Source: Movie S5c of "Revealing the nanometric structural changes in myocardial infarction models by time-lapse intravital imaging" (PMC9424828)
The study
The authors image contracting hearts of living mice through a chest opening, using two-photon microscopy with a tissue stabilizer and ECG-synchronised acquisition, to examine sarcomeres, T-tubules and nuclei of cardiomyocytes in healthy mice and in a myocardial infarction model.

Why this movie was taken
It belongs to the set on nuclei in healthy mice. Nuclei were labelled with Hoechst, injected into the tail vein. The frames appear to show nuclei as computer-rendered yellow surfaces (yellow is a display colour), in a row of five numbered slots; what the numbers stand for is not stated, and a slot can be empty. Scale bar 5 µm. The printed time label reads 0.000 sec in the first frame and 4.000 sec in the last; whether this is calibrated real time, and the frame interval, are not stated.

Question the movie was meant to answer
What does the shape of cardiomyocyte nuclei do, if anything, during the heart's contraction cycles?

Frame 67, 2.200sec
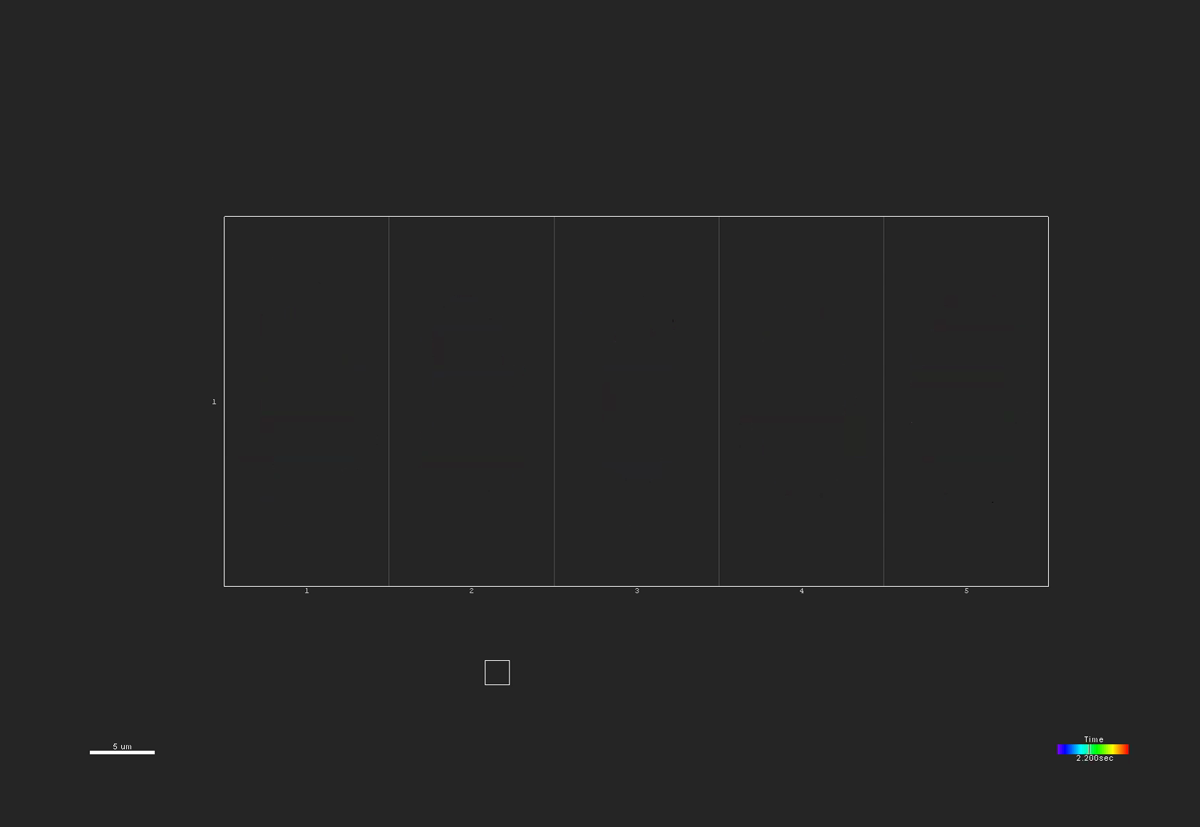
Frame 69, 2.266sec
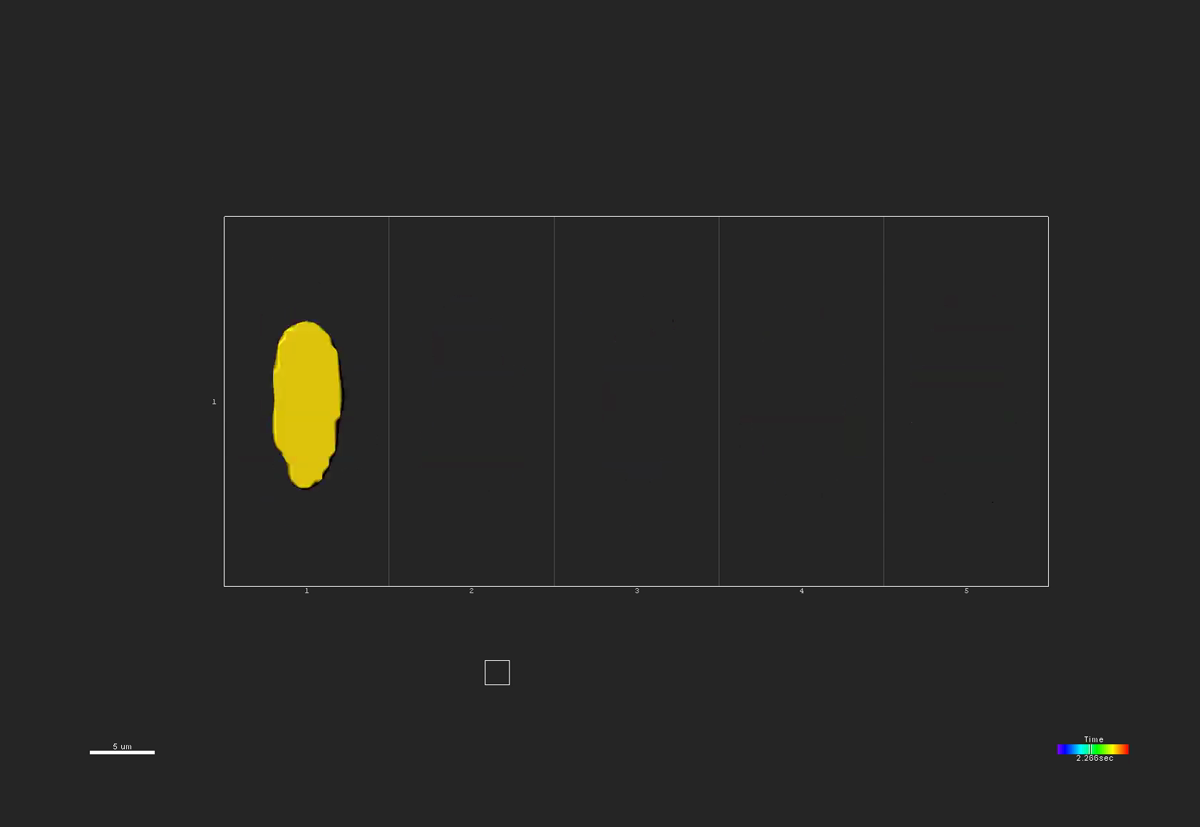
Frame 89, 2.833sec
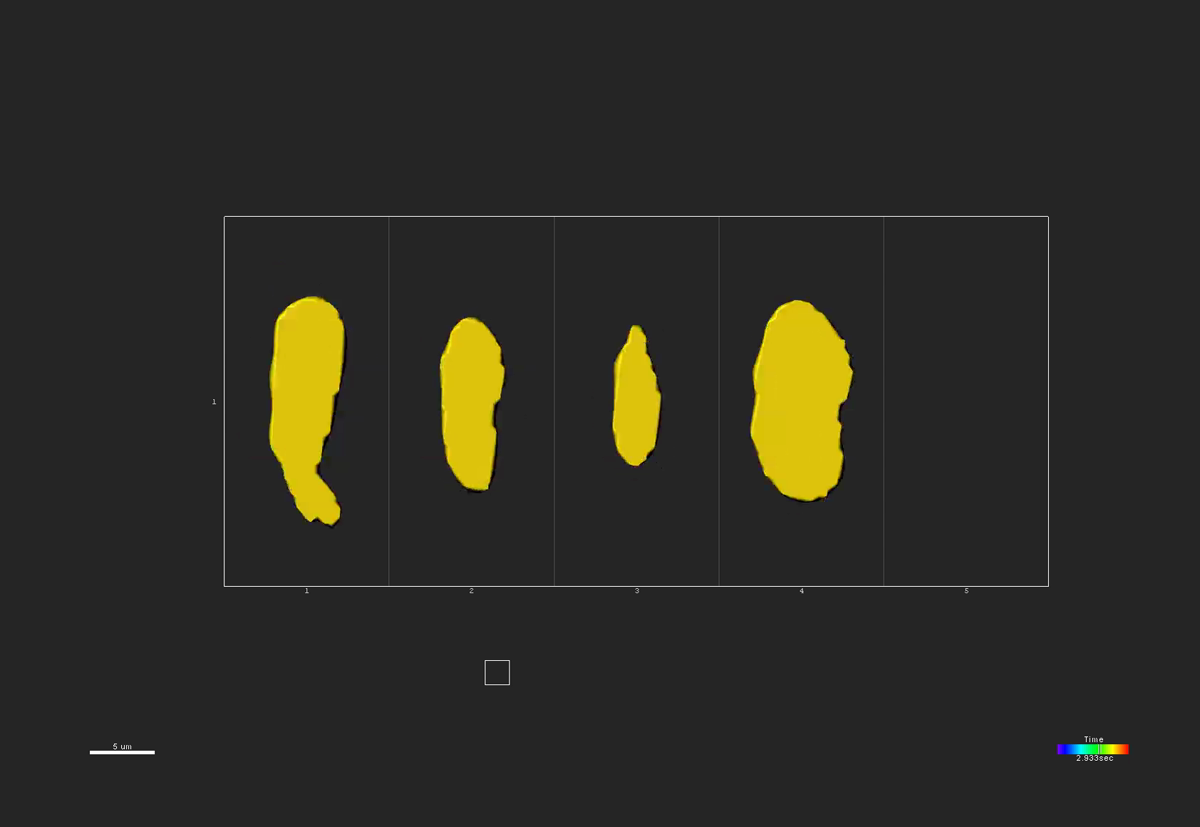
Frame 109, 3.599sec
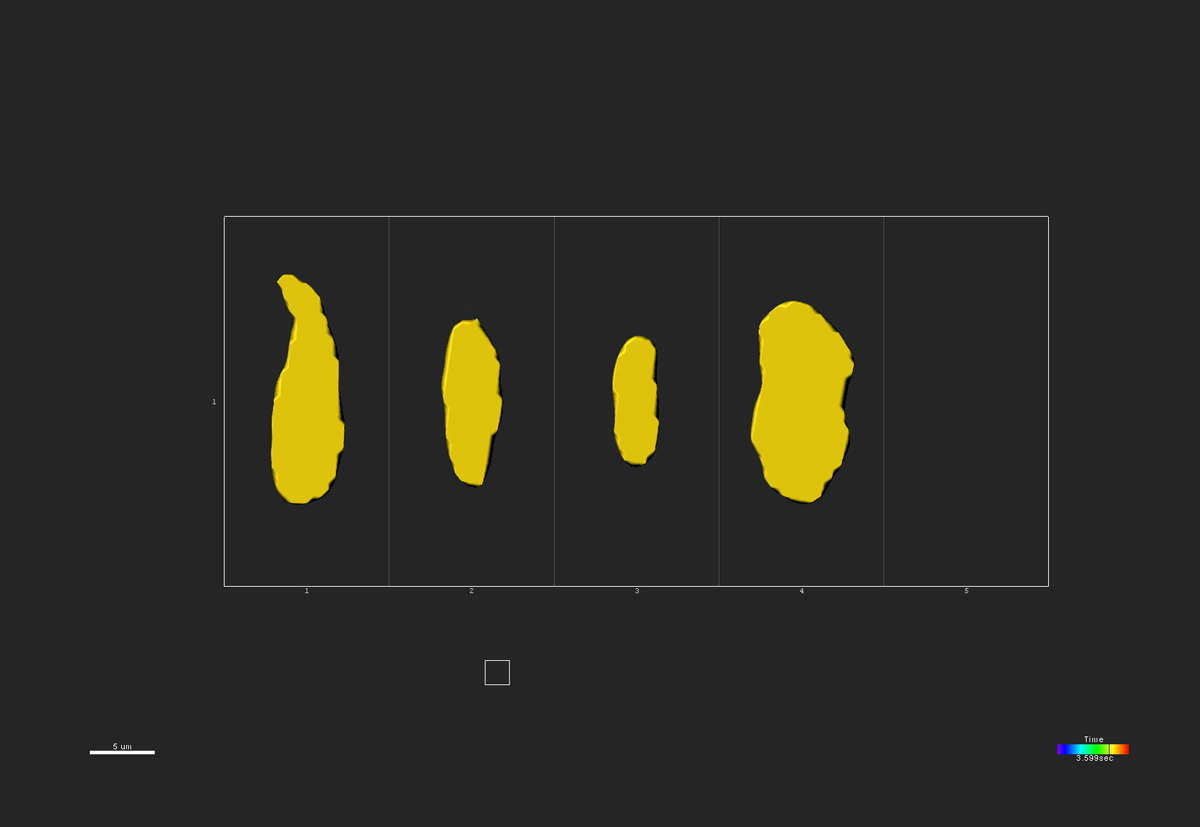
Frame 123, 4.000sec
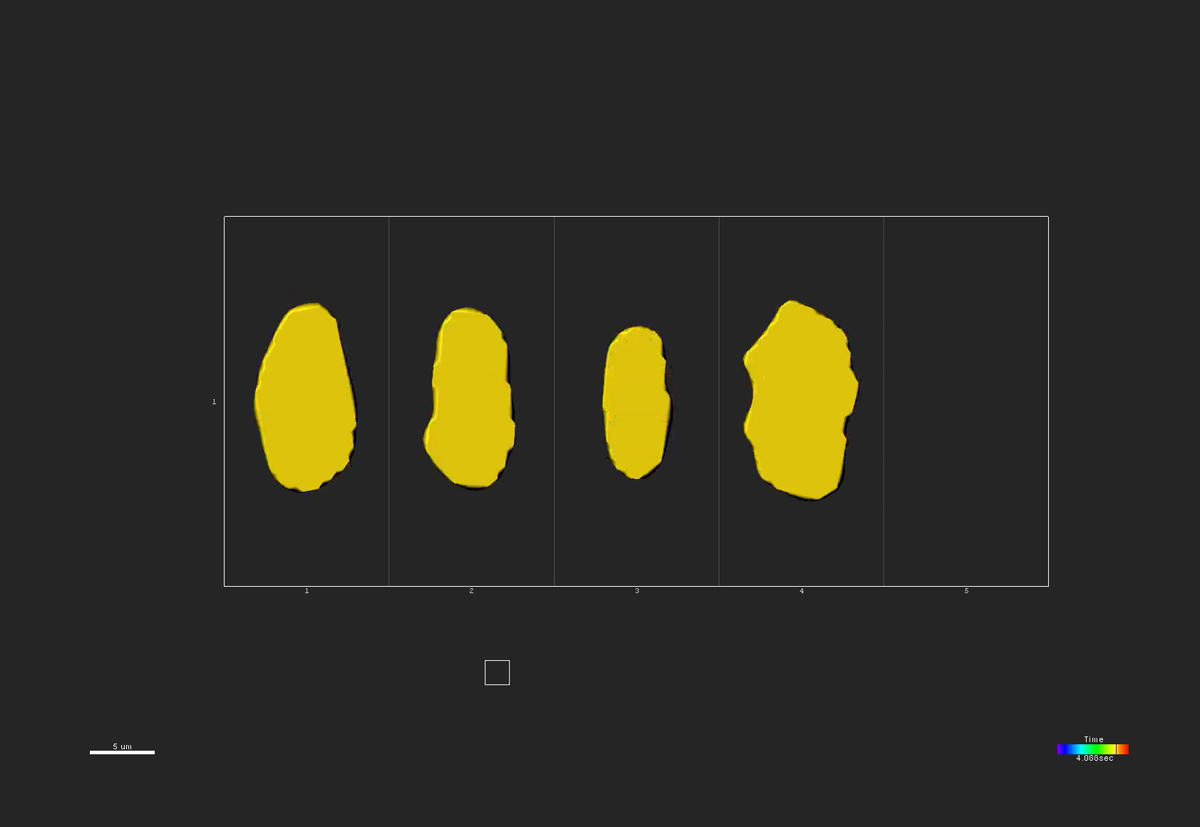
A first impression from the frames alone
The broadening fades unevenly: the first nucleus loses most of it, the second and third keep much of theirs. Seen: at the broad step the first nucleus is about 1.9 times its narrow width both early (frames 3-39) and after the gap (frames 91, 95), but only about 1.3-1.4 times in frames 119-123. The second goes only from about 1.65 to 1.5 times and the third from about 1.6 to 1.5. The first also becomes about 10-14% longer at this step as it narrows, while the second does not. Full amplitude at frames 91-95 means the displacement did not directly start the fade, which refines my summary. Inference: a pulse of wall velocity shorter than one frame is moving out of the scan lines that cross the first nucleus but still covers the others. Nuclei at different positions would then report the velocity profile of the beat within a frame. A uniform decline in stretch, or one shared change in contraction strength, predicts equal proportional loss.

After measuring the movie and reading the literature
Nuclear broadening fades as scan timing drifts
Three heart-cell nuclei in one recording seem to widen with every beat and then lose that widening unevenly, but the tissue around them is stretched along the scan direction too, which accounts for nearly all of the fade in two nuclei and about two thirds in the third.

Two tests the first reader asked for cannot be run on the published files: line-by-line comparison with the ECG, and a scan turned by 90 degrees. Scan direction and beat timing are therefore inferred below.

Nuclei drawn as yellow surfaces become broad once in every four frames, and the broadening later fades unevenly. From the early median to frame 123, nucleus 1 falls from 2.19 to 1.43 times its narrow width, nucleus 2 from 1.74 to 1.46 and nucleus 3 from 1.64 to 1.48. The late values are nearly equal, so much of the unevenness is that nucleus 1 started higher. This is three nuclei in one recording.

The companion movie S5a shows the same nuclei inside the tissue. At the broad step the whole field is drawn out along one axis. With the nuclei masked, I matched the remaining tissue line by line to a narrow frame. The stretch at the lines of nucleus 3 equals its width ratio within 7% in 26 of 26 cycles; for nucleus 2 within 19% in 26 of 26. From frame 91 on, tissue stretch is ordered nucleus 3 > 2 > 1 in 9 of 9 cycles. Narrow control frames give 1.00. Distances between nuclear centres fade as well.

The lost stretch moves into the following frame: about 0.9 at lines 138-168 early, 1.58-1.75 in frame 148. Tissue position joins smoothly between frames only if scanning runs from bottom to top of the display. I infer that the beat slightly outlasts four frames, so wall motion arrives later in each frame, and nucleus 1, scanned first, misses it first. The reader's moving pulse is thus supported, but it lasts about one frame rather than less.

Several results go against a complete account. Nucleus 1 is wider than its local tissue stretch in 26 of 26 cycles, about 1.36-fold early; its correlation is only 0.51; its first drop, at frame 99, comes before the tissue there changes. Tissue stretch explains about 67% of its fade and about 58% of the difference between nuclei 1 and 3. The hand-over to the next frame is weak in the nuclei themselves (nucleus 1 in 4 of 6 late cycles, nucleus 2 in 1 of 6). Nucleus 1 also lengthens. A changed optical section is the likeliest remainder, untested.

The paper reads S5C as nuclei compressing longitudinally in systole; it reports neither the fade nor a scan-distortion test in what I read. In-frame distortion of beating-heart scans is well known. The finding is mainly an artefact of a known kind, and a warning about reading transverse widths in this one movie as nuclear mechanics.

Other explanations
1. Real nuclear widening in systole (paper's reading), weakening later. Against as main cause: masked tissue is stretched 1.6-1.9-fold as well, too much for real strain, and the stretch shifts into the next frame. About 3% as main cause; a small added part is likely but not separable here.

2. Change of focal plane, giving another section of N1. For: field texture changes at the broad step; N1's excess width, its early drop at frame 99 and its length change are not explained by slow-axis stretch. Untested (no z data). About 15% as a main contributor to the uneven part of the fade; the likeliest source of N1's excess.

3. Surface-fitting error. For: tails and fragments in narrow frames, which set the baseline. Against: distances between nuclear centres also fade (frame 3 to 123: N3-N2 36 to 31 px, N2-N1 46 to 38, N1 to left nucleus 329 to 197). About 5%, but it may add to N1's excess.

4. Playback or rendering fault. One repeated time point and repeated renderings in Video10; the fade passes through unbroken. Rejected as cause.

5. The reader's pulse 'shorter than one frame'. The moving-pulse part is supported. The duration is not: early stretch covers all reliably measured lines (48-198), so it lasts about a frame. The nuclei also move to later display lines (N1 centre 0.34 to 0.57 of frame height).

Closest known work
Nearest: PMC4428079 (passages opened). Review of beating-heart laser scanning: in-frame distortion arises because points on the raster path are taken at different times, with severity set by the organ's instant speed. Same mechanism. What is left as new is only its application to this movie's nuclear shapes and the drift between frames.
PMC6207786 (passages opened): two-photon beating rat heart; states that tissue movement during each frame's scan distorted the image and corrects it by non-rigid registration. Same problem; no per-nucleus fade in the passages read.
Abstracts or openings only: PMC6201912 (retina, intraframe correction), PMC13289718 (rolling-shutter correction), PMC12611788 (real contraction-coupled nuclear strain).

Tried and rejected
Repeated frames as cause of the fade: one repeat found, fade unaffected. Equal proportional loss: rejected for tissue (9 of 9 late cycles ordered). Top-to-bottom scanning: displacement would jump between frames. MI movies as controls: slots not followed. First crop of the time label missed it. Negative control: narrow frames 1 and 9 against frame 5 give stretch 1.00. Calibrated wall speed not attempted (zoom not stated). Frame 5 as reference may itself be distorted, so all stretches are relative; outermost lines are unreliable.

